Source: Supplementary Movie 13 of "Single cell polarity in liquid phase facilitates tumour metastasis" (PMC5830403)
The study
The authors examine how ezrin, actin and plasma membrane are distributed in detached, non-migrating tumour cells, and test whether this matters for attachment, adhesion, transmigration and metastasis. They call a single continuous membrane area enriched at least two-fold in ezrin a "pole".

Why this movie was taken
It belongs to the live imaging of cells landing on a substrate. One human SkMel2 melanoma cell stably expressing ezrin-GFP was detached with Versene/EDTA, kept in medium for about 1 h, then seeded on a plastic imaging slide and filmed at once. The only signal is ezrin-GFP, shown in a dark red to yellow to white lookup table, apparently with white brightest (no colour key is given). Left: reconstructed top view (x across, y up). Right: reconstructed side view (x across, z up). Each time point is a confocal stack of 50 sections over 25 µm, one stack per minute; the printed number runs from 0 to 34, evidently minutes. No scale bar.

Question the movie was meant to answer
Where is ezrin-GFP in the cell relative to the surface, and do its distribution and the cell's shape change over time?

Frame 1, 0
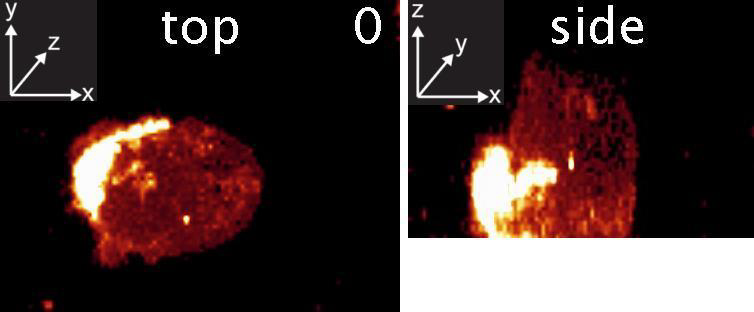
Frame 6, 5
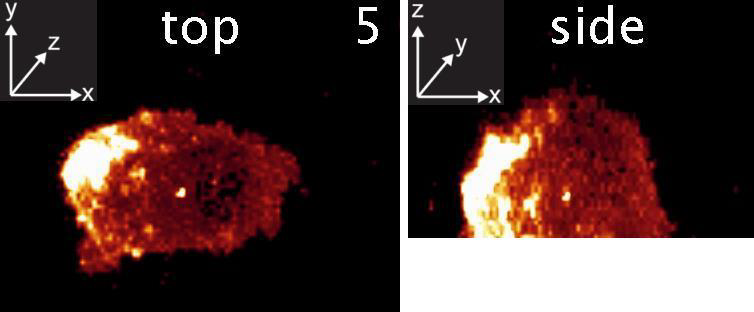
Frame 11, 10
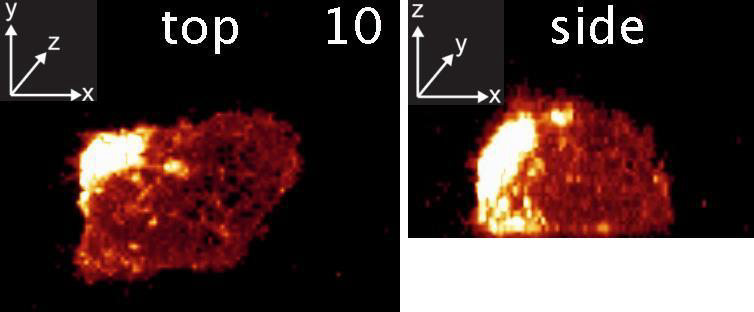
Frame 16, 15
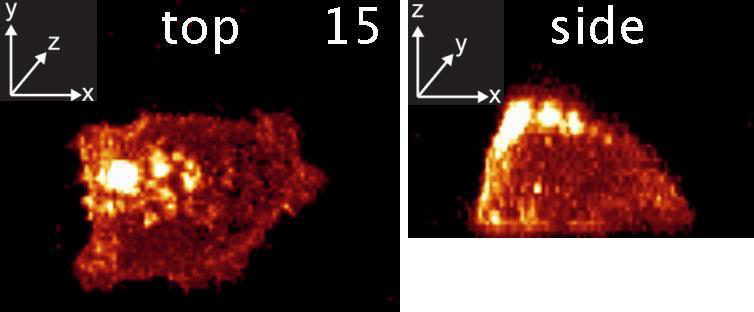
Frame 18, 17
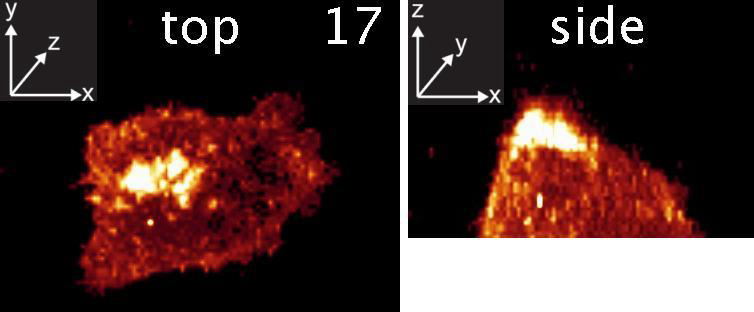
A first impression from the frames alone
The pole's top becomes level with the roof largely before the main climb, because the dim roof sinks beside it. Seen: at clock 0 the dense pole ends near mid-height and a tall dim dome rises above it. By eye, the gap between the pole's top and the roof narrows steadily through clocks 2-8 and is almost gone by clocks 10-11, before the pole's lower part leaves the base. Comparing these two heights within the same stack cancels vertical drift. With the base in view (clocks 2-3, 7, 11), the dim roof seems to drop while the pole's top stays about level or rises slightly. This qualifies the notes, which dated the rise to clocks 11-15 and called the cell's height roughly constant; the later peak is the pole itself. Inference: there may be two steps. Spreading first brings the ezrin-poor roof down, then the pole's tail retracts upward. A stiffer pole cortex could resist the first step. This changes the mechanism, since part of the relocation would need no transport of ezrin.

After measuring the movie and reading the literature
Cell roof sinks while ezrin patch starts rising
In one melanoma cell settling on plastic, roughly two thirds of the early closing of the height gap between an ezrin-rich side patch and the cell's top came from the top sinking, but a second cell, on an endothelial layer, did it in the opposite order and the patch still made most of its own climb later.

The claim kept is about one cell: in 1 of 1 cells in this movie, roof sinking supplied roughly two thirds of the early gap closure. The only other testable cell (Movie 14) did the reverse, so nothing general follows. The decisive tests, a membrane marker, fixed beads, raw stacks and a stiffness measurement, cannot be run here.

When this melanoma cell lands, its ezrin pole lies on the left flank below a tall ezrin-poor dome. Within single stacks the gap between roof and pole top shrinks from 96 px at clock 0 to 63 at clock 3 and 33 at clock 11, then settles at 22-31, the halo over the saturated pole. That levelling is secure. What causes it needs absolute height, and the side view jumps by about 15 px in a four-minute cycle, most likely the focus. I therefore compared only stacks with the basal rim in view. From clock 2 to 11 the roof falls 24-29 px and the pole top rises 10-17, a roof share of 0.59-0.74 over 60 threshold and base choices. The footprint grows meanwhile, so flattening during spreading is the likeliest cause.

The reader's 'pole about level' is wrong for clocks 2-7, when the pole rises more than the roof falls; clocks 7-11 are nearly all roof. The share thus leans on clock 11, whose rim is weak, and the far columns show no fall. Half the closure comes in the first three minutes. Settling may contribute then: Movie 12 loses similar height early, with its pole staying low.

The two-step mechanism is only partly supported. The motions overlap, and most of the pole's own climb, 109 to 140 px, follows clock 11, with its tail leaving the base at clocks 14-15. Flattening levels pole and roof but does not replace transport. Stiffness is untested; the paper's phospho-myosin at the pole only makes it plausible.

On HUVEC the pole reaches the top by clock 20 while the cell stays tall, and flattening follows. With one cell each, substrate and cell-to-cell variation cannot be told apart.

The paper shows this cell in Fig. 5e under a single upward arrow and does not separate the motions. Round-to-hemispheric flattening with an apical moesin bud is known. What remains is a small, real qualification in one cell: reading pole orientation from relative height mixes shape change with movement.

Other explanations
1. Focus drift makes the roof seem to fall. FOR: real 4-minute sawtooth. AGAINST: the gap is within-stack; the fall survives in base-visible stacks with 4 px added error. It corrupts raw heights. Likelihood 0.05 for the gap, 0.15 for the two-thirds share.
2. Dim roof lost to bleaching, attenuation or threshold. FOR: the top is dimmest. AGAINST: same fall at thresholds 30-80; dim intensity 128 at clock 2, 124 at clock 11. Likelihood 0.05.
3. Late settling, tilt or rolling. FOR: half of the closure is in clocks 0-3; the pole moves in y in the top view; an internal spot sinks; Movie 12 shows a similar early height loss, 149 to 126 px between 1:30 and 4:50, with a stationary low pole. AGAINST: footprint keeps widening; a roof-level spot, if a single one, goes down (138 to 117) at nearly constant x. Likelihood 0.25 as main cause of clocks 0-3; 0.1 for clocks 3-11.
4. Pole rise alone. FOR: leads at clocks 2-7. AGAINST: only 8-17 px of the clock 2/3-11 closure. Likelihood 0.05.

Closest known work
PMC5830403 (opened): same cell, same relocation; does not separate roof sinking from pole rise. PMC3426669 (opened), nearest independent paper: HUVEC go from round to hemispheric on attachment and carry an apical actin/moesin bud at 25 min; it cites Estecha et al. 2009 for melanoma. Same: flattening accompanies an apical ERM cap. Differs: fixed cells, no pre-existing lateral pole, no height series in the part read. What is left as new: only the measured split and timing in one cell. Estecha 2009 was not found by search and not read. PMC4592969 (abstract only): ezrin and membrane tension, relevant only to the untested stiffness idea.

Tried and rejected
Corrected from my first version: I had said by eye that Movie 12 shows no sinking; measured, it sinks modestly. Raw heights rejected because of the sawtooth; Movie 14 lacks a clear one (phase means within 1 px). Roof-position column in a check discarded (label mask). Spot tracking is weak: two internal spots at clock 2, and the roof spot's identity is assumed. Several searches gave nothing relevant. Movies 7, 8 and 16 not opened: widefield or 2D projection, no side view.

